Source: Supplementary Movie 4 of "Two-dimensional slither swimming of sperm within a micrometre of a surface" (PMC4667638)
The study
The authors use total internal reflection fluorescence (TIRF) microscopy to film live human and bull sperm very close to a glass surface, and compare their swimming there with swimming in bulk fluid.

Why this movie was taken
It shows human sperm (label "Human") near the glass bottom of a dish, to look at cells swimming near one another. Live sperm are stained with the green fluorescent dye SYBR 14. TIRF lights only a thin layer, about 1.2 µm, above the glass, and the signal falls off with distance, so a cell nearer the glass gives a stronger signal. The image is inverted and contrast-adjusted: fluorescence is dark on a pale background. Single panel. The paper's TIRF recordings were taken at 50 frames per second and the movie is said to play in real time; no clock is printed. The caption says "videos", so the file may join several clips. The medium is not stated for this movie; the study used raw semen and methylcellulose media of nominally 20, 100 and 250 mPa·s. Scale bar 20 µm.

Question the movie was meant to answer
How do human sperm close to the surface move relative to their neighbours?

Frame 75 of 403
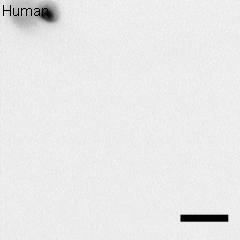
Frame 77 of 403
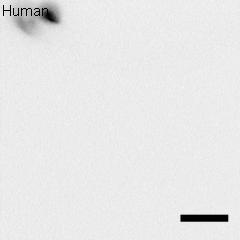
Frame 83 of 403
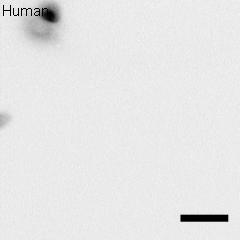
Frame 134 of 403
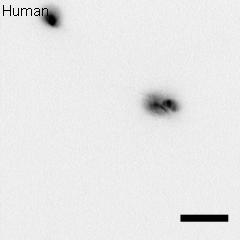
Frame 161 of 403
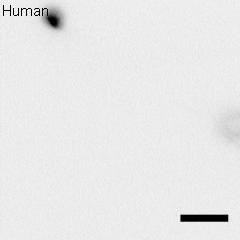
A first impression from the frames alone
Headings about 50° apart become nearly parallel at head overlap, and one cell turns against the common curving sense whichever head it becomes. Rough centroids in the sheets put the faint cell about 40° downward before contact (92-115) and the newcomer about 15° upward (92-104). After overlap (127-138) both emerging heads travel about 15-25° downward. The notes treated the counter-turn as dependent on identity. But if the faint cell is either emerging head, it still turned roughly 15-25° anticlockwise as displayed, opposite to most tracked cells here. The newcomer's clockwise turn also seems to quicken around contact. Shared wall-guided circling therefore does not explain this event easily. Inference: tail contact, steric contact or near-field flow aligned the two cells. It is a single event with saturated, overlapping heads.

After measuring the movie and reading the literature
Two sperm meet; one steadily curves, one deflects
In one meeting of two human sperm on crossing courses, the paths became briefly parallel mainly because one cell was already curving at a steady rate; the other bent about 25° the opposite way as their heads merged, and whether touching caused that bend is untested.

This is one meeting of two cells, and the test that matters most, whether the deflected cell was already turning before contact, came out undecided.

Two human sperm near the glass approach, merge in the image and leave with similar headings, in an unspliced stretch. The first cell, F, is a broad halo that brightens about every half second, as a rolling head dipping toward the glass would. The newcomer, N, is compact. These appearances persist, so identity is fairly secure: N leads and F trails.

Before contact F heads 44° below horizontal and N 15° above. During overlap the values are 20 and 6° below; after it, 19 and 27°. So the near-parallel phase and F's 25° anticlockwise change are in the pixels. The claim that N's turn quickens is not: it is about 1.0-1.3° per frame before, 0.9 after and 0.95 overall. One arc does fit N slightly worse than two, so a small flattening is possible.

About 42° of the relative rotation is therefore N's ordinary circling. Its heading sweeps past F's near frame 134, and the cells are diverging by frames 142-155. Mutual alignment is not supported; only F's smaller deflection needs explaining.

Contact may explain it. F changes around the merger and then sits directly behind N. Anticlockwise turns this strong are uncommon here: 0 of 6 other tracks in a comparable window measure, and 1 of 26 moving tracks in a looser one. But that one cell turned 19° with its neighbour at least 24 µm away, and weaker anticlockwise curving is ordinary: 10 of 35 tracks here, and a minority in the paper. F also wobbles by tens of degrees, had just passed a stationary cell, and the merged heads are saturated.

No second usable human crossing was found, but the automatic search also failed to return this one, so its zero is weak.

The source paper describes synchronized neighbours, and its Fig. 6d shows a different, co-moving human pair. Contact scattering of human sperm and encounters that change turning sense are published (PMC7299960); simulations give near alignment after collision (PMC5908526).

My commitment: N's steady circling plus a contact or near-flow deflection of F, 50%; no interaction, 38%. Seen are the headings; cause is untested. Imaging tails and unsaturated heads over many crossings would decide.

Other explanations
1. No interaction: N circles clockwise, F is an anticlockwise-curving cell or is relaxing after passing the stationary cell (about 38%). For: the paper reports 56-75% clockwise human slither swimmers, so a minority curve the other way; 10 of 35 loose tracks here curve anticlockwise after removing one track that joined F to N; one Movie 2 cell (100 mPa·s) turned 107 to 88° over frames 310-331 with its neighbour at least 58 px (24 µm) away. Against: that turn is 19°, smaller than F's 25°; strong anticlockwise cases are few (0 of 6 tracks; 1 of 26).
2. Both cells actively aligned, as the first reader proposed (about 7%). Against: N does not quicken and the cells diverge. For: N's arc is slightly flatter after than before.
3. Artefact: swapped heads, or halo centroid moved by rolling and blooming (about 5%). Against: halo and compact shapes persist, and chords over a full brightening cycle still differ.
4. Cells pass at different heights with no touch: cannot be excluded; counted within rival 1.

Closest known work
Nearest: PMC7299960 (opened passages): human sperm in microchannels scatter by contact; left- and right-turners are about equally common at low density; interactions can change a left-turner's direction. Same: human sperm redirected by encounters, mixed turning senses. Differs: channel corners, no TIRF, contact scattering between oppositely moving cells. PMC5908526 (opened passages): planar simulation where collisions lead to near alignment or anti-alignment; it notes real sperm may pass over one another and both turn. PMC5466690 (opened passages): bull sperm align in clusters in viscoelastic fluid; transient pairs rare in viscous fluid. PMC4667638 (opened): the source; synchronized neighbours, no crossing angles. Left as new: only one TIRF example in which the rolling cell's heading changed while the compact cell kept its curve.

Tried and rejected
First two-Gaussian fit exchanged the cells after overlap; replaced by separate fits before and after using halo versus compact shape. Extrapolating F's pre-contact arc: one choice of frames lands within 3 px of the observed frame 126 position, others miss by tens of px, so it is evidence neither way. Strict tracker gave 7 tracks, one of them F joined to N; the looser one gave 36, including the same joined track and some slow or imperfect ones. The crossing search found none usable in human clips, and it also failed to return this event itself, so its zero is weak. Pairs in clips 3 and 4 looked near-parallel before overlap, by eye only. Clip 2 as a duplicate of Movie 2: best image correlations 0.50-0.79 at scattered frames and panels, no match.

